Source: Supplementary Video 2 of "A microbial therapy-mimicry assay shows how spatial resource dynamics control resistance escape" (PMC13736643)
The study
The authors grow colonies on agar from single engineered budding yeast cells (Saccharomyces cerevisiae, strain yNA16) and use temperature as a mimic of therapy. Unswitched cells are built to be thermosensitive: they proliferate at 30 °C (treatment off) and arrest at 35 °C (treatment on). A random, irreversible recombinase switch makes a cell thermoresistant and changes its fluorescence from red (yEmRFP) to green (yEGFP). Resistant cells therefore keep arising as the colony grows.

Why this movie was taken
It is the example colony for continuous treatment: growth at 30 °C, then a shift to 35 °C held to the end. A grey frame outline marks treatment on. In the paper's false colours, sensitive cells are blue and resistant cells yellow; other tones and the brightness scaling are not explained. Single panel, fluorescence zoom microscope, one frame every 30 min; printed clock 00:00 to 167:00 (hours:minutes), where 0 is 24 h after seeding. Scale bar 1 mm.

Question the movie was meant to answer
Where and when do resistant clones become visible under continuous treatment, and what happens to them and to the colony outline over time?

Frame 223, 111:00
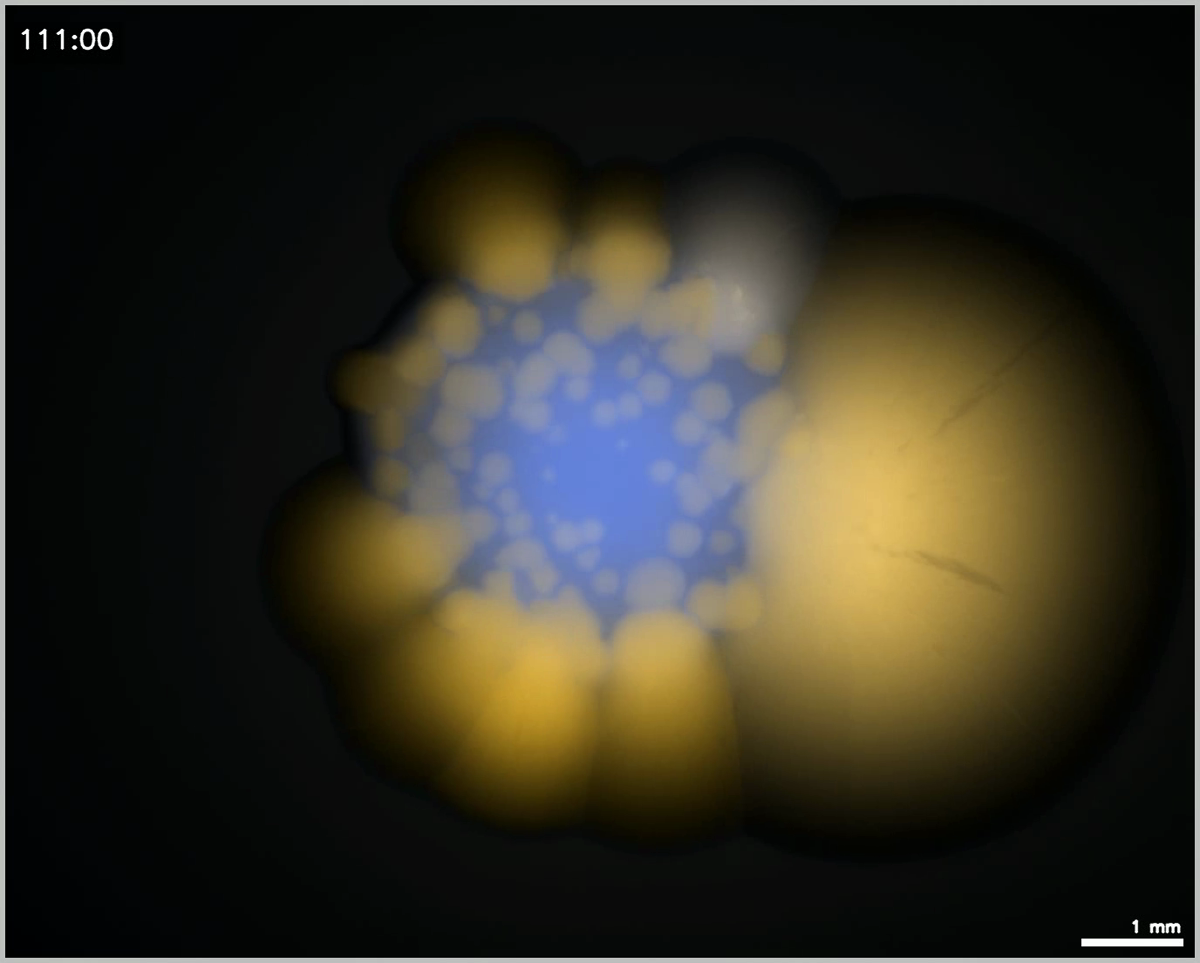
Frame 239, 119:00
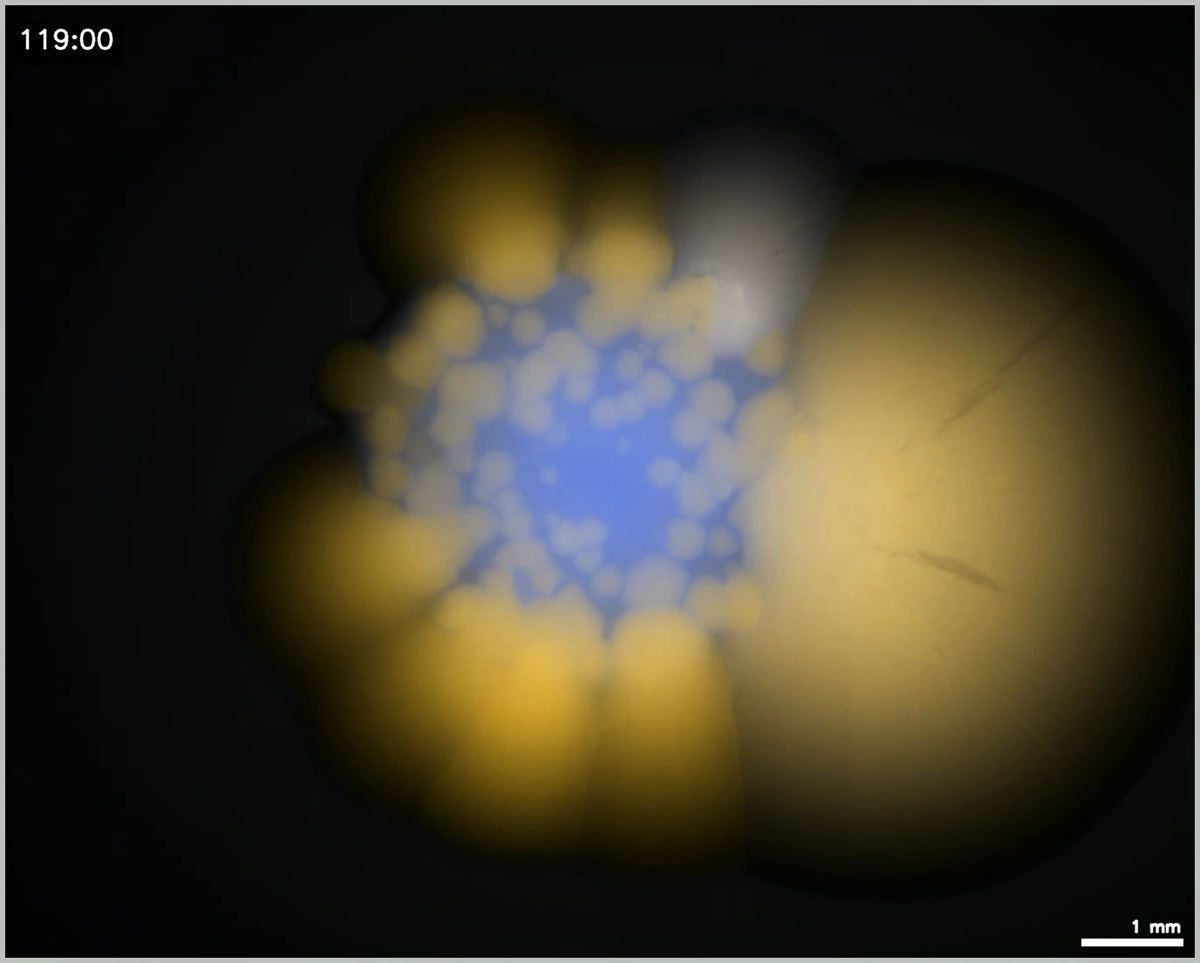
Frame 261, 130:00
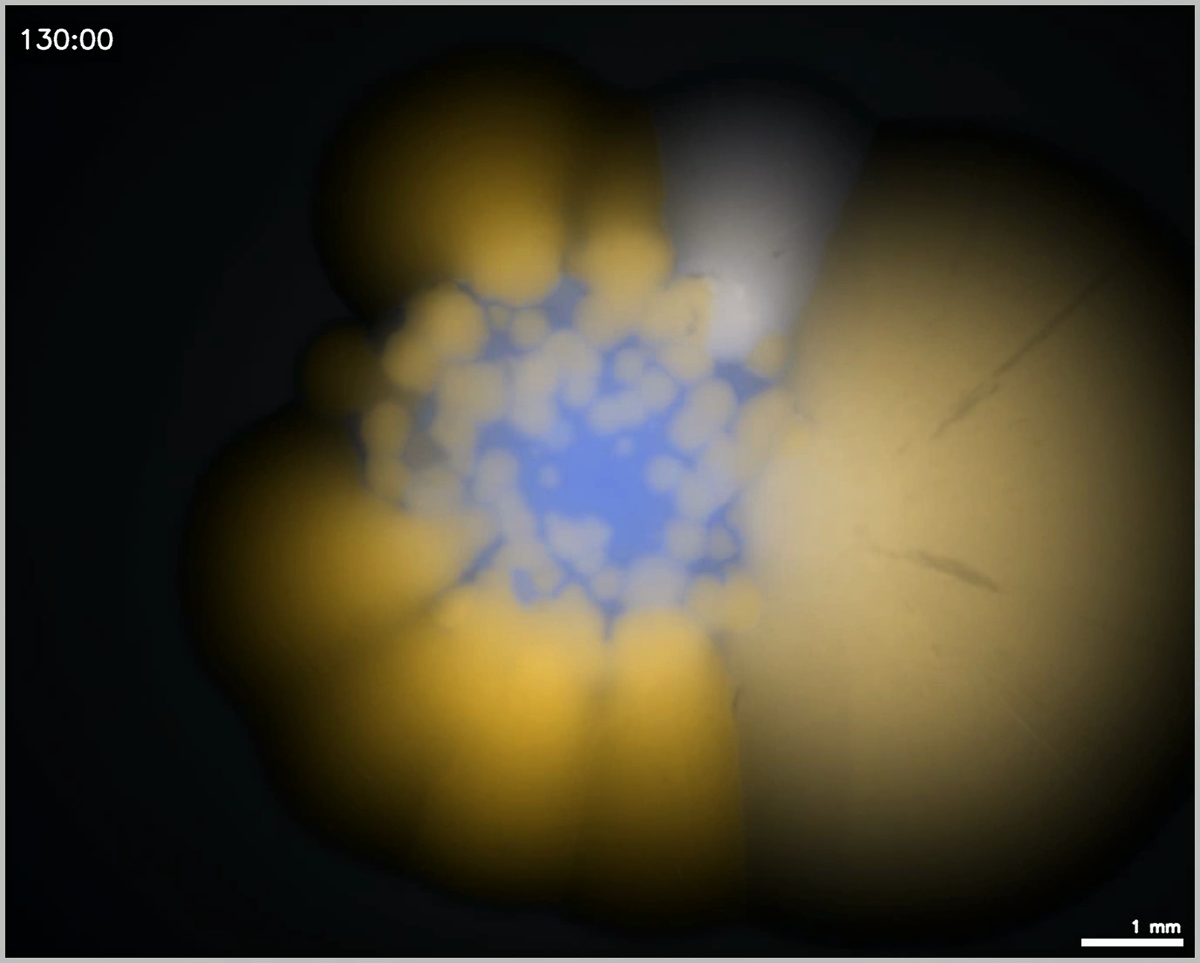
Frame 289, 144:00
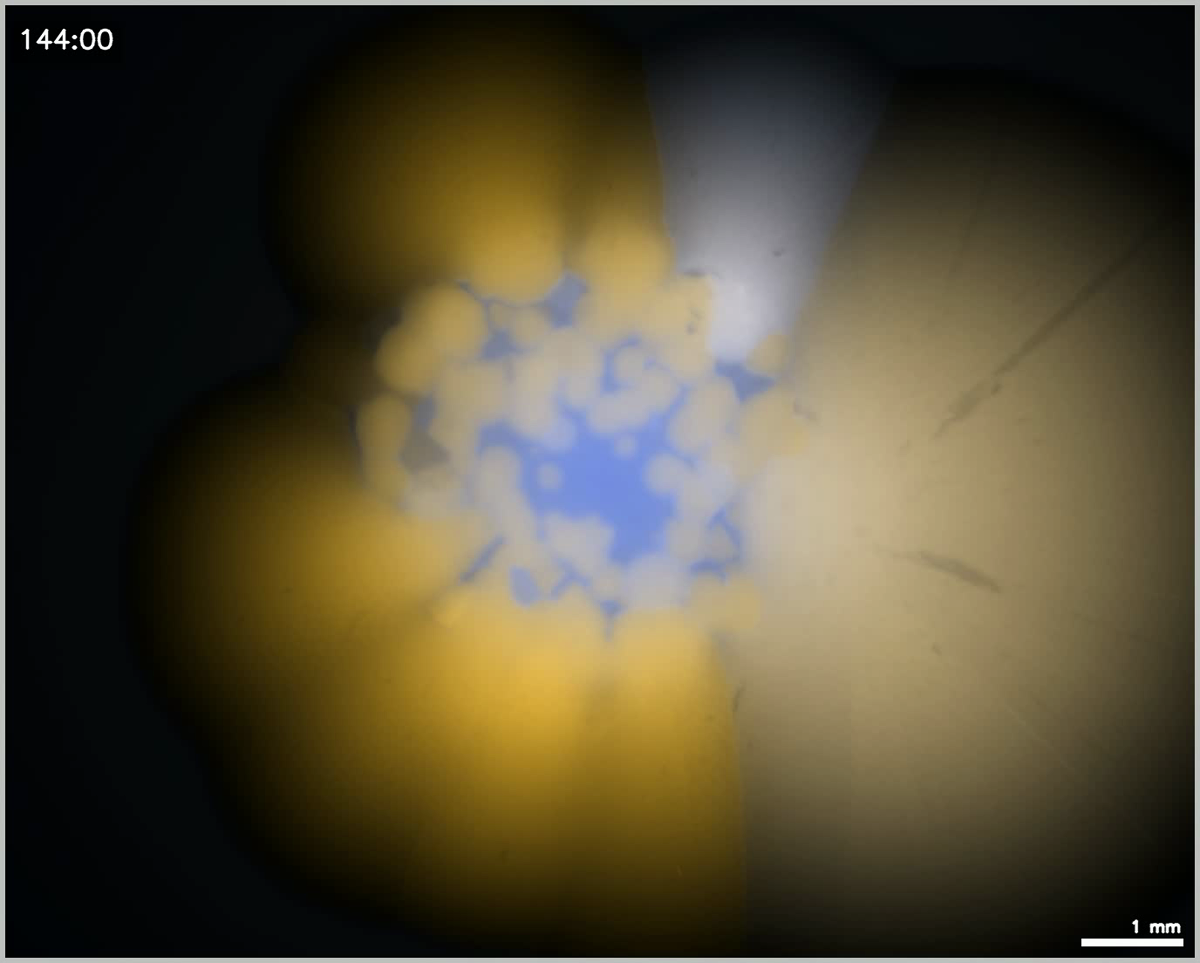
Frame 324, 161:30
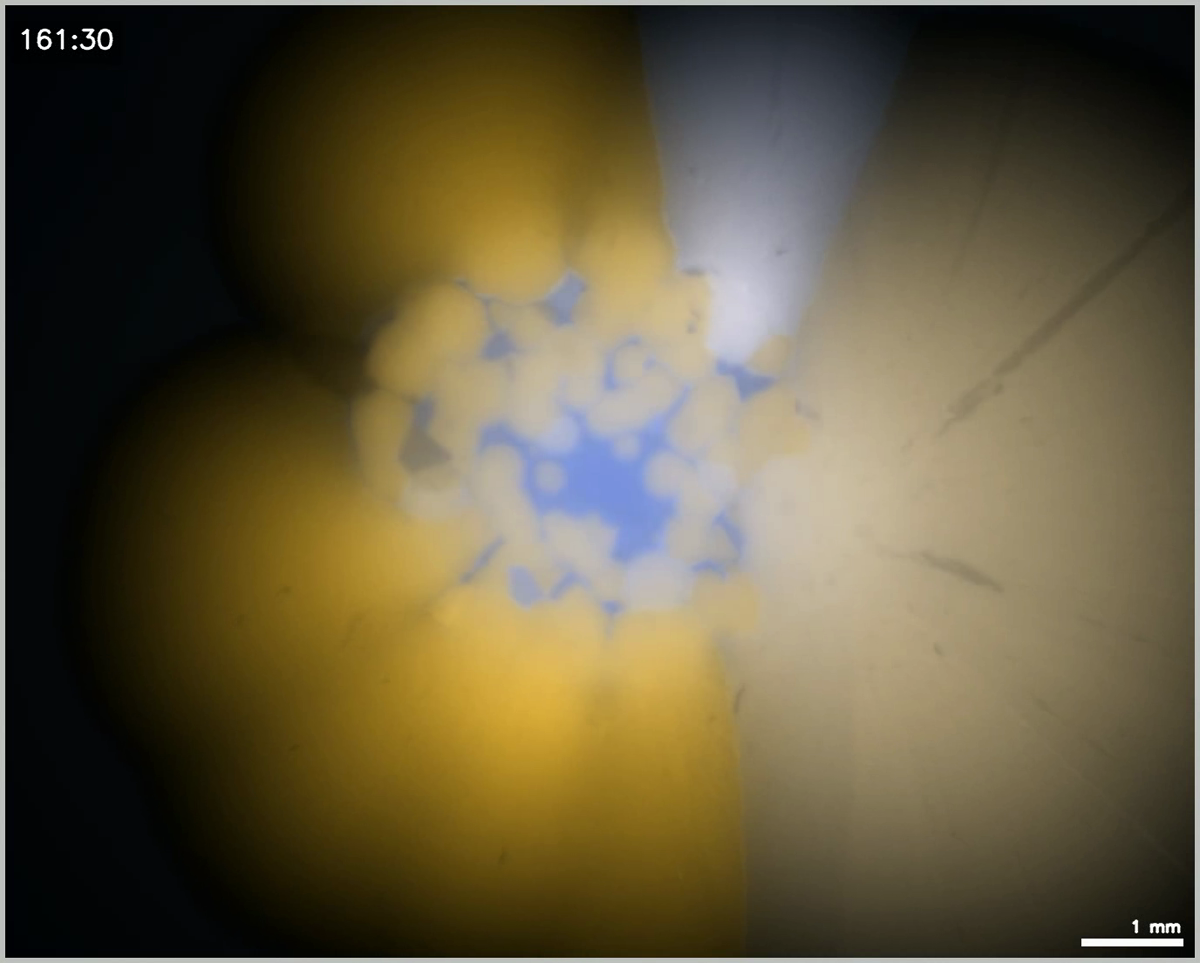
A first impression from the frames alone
Reporter tone of the first lobe drifts while clones touching it keep theirs. Seen: the largest lobe loses its resistant-dominated tone over tens of hours. The lower lobes keep theirs, with a sharp straight border. The small neighbour enclosed at the lobe's inner edge, visible since about 50:30, and the small clones at its two inner corners also still look more yEGFP-like than the lobe around them. These enclosed clones act as an internal control: they share the place, the display scaling and probably poor nutrients, and one is nearly as old, yet they do not drift as far. This weakens age, local environment or scaling as complete explanations and points to a difference between clones. Inference: possible causes are yEGFP decline or silencing, retained yEmRFP, red autofluorescence, or altered reporter copy number. Greater layer thickness in the lobe remains open.

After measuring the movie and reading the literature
Resistant yeast lobes come in different colour classes
In 3 of the 4 colonies where resistant yeast grew large lobes, some lobes had a paler colour than others right up to sharp borders, while the slow colour drift that was reported is partly shared by the other lobes and cannot be separated from display scaling; the cause is untested.

The tests that would decide this (raw channels, layer height, flow cytometry, sequencing) cannot be run on these movies, and one of my own measurements speaks against my simplest explanation.

Under continuous 35 °C the first clone to escape the arrested colony makes the largest lobe. The first reader saw its green-dominated tone fade while touching clones kept theirs.

The fading is in the pixels: outer-lobe B/Y (red over green display) rises from 0.39 to 0.99 between frames 210 and 335. The straight border with the lower lobes is real, with steps in both channels. But the lower lobes drift too: in one border strip they go from 0.11 to 0.22 while the first lobe goes from 0.43 to 0.86. Against a purely shared drift, the first lobe's offset-free slope rises 1.9-fold, more than all 4 yellow sectors (1.1 to 1.6). In Video 13 the yellow lobes instead rise by the larger factor. Channel maxima stay nearly fixed, so I infer per-frame scaling; Methods say only that the display was adjusted for visualization. How much drift is biology is open.

The enclosed clone is a weak control: it starts redder, gains red as the lobe does and ends slightly greener (1.02 against 1.13).

The difference between clones rests on better evidence. Late B/Y is 0.67-1.05 in 4 of 4 pale lobes from 3 colonies and about 0.17-0.37 in 7 of 7 measured yellow lobes, with one grey-white lobe above both. Tone is nearly flat inside lobes. A fourth colony, Video 12, shows only yellow lobes; two other movies opened cannot test it.

The cause is untested. The strain has two green sources, so a clone missing one would be dimmer. A green step of about 0.7 fits this at the main border and in one Video 3 clone pair. In Video 13, however, green is about equal across the borders while red steps about 3-fold. More red in pale clones, from retained reporter or autofluorescence, now fits at least as well.

Neither the text and supplements I read nor a limited search mentions these tones. The paper's main and Extended Data figures, including Fig. 2c of this colony, were not available. The nearest other paper opened, PMC9789051, was read only by keyword. Pale lobes escaped first in 3 of 4 colonies, but the sample is small and confounded, so no fitness claim is made.

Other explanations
1. Higher red in pale clones, as retained yEmRFP or red autofluorescence (about 0.45). For: red steps about 3-fold at the borders in 2 of 2 colonies profiled late; steeper slope in the pale lobe. Against: no red step in the early split clone of Video 3; black-level subtraction may exaggerate the fold. Which red source is untested.

2. Clone-specific yEGFP decline or silencing over time (about 0.1). For: lobe Y falls after frame 225. Against: this coincides with a likely change of the scaling reference; red rises as well; no green deficit at the Video 13 borders.

3. Layer thickness (about 0.05). Against: flat B/Y from interior to rim and a step at the border. Height was not measured.

4. Age or time since escape (about 0.15). For: by eye the first lobe to escape is pale in 3 of 4 colonies with lobes. Against: yellow first escaper in Video 12; adjoining dim and bright clones seen together in Video 3.

5. Pure display artefact (about 0.05 for the border; open for the drift). It cannot make a same-frame border.

6. Scattered red from the core: real close to the core, not at distant borders.

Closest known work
Nearest opened: PMC13736643 itself, same strain and colony. It describes two GFP sources, not pale or dim resistant clones.

PMC9789051 (opened by keyword only): fluorescence-coupled synthetic mutations in yeast colonies. The few passages returned did not describe brightness classes or drift; the rest was not read.

Left as new: the description of pale, yellow and grey-white resistant lobes in these movies, with cause unknown.

Not opened: PMC3434021 (mouse red-to-green Cre reporter), PMC4931842 (red autofluorescence and age in C. elegans). Leads only.

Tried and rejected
Discarded: the a check 'ratio' column (background box included the frame; a check replaced it); strips with near-zero lower-lobe signal (x99, x137); corner background as a gain measure (quantised); rim readings after plateau or caught on other edges, including Video 13's upper-left pale lobe near the picture edge. Part of a check failed and was rerun in a check. Withdrawn from the first version: that both classes always rise 1.5- to 2-fold (checks give about 1.1 to 2), that there are two discrete classes, and that GFP copy loss is the leading cause (a check speaks against it). Literature searches gave no direct match.

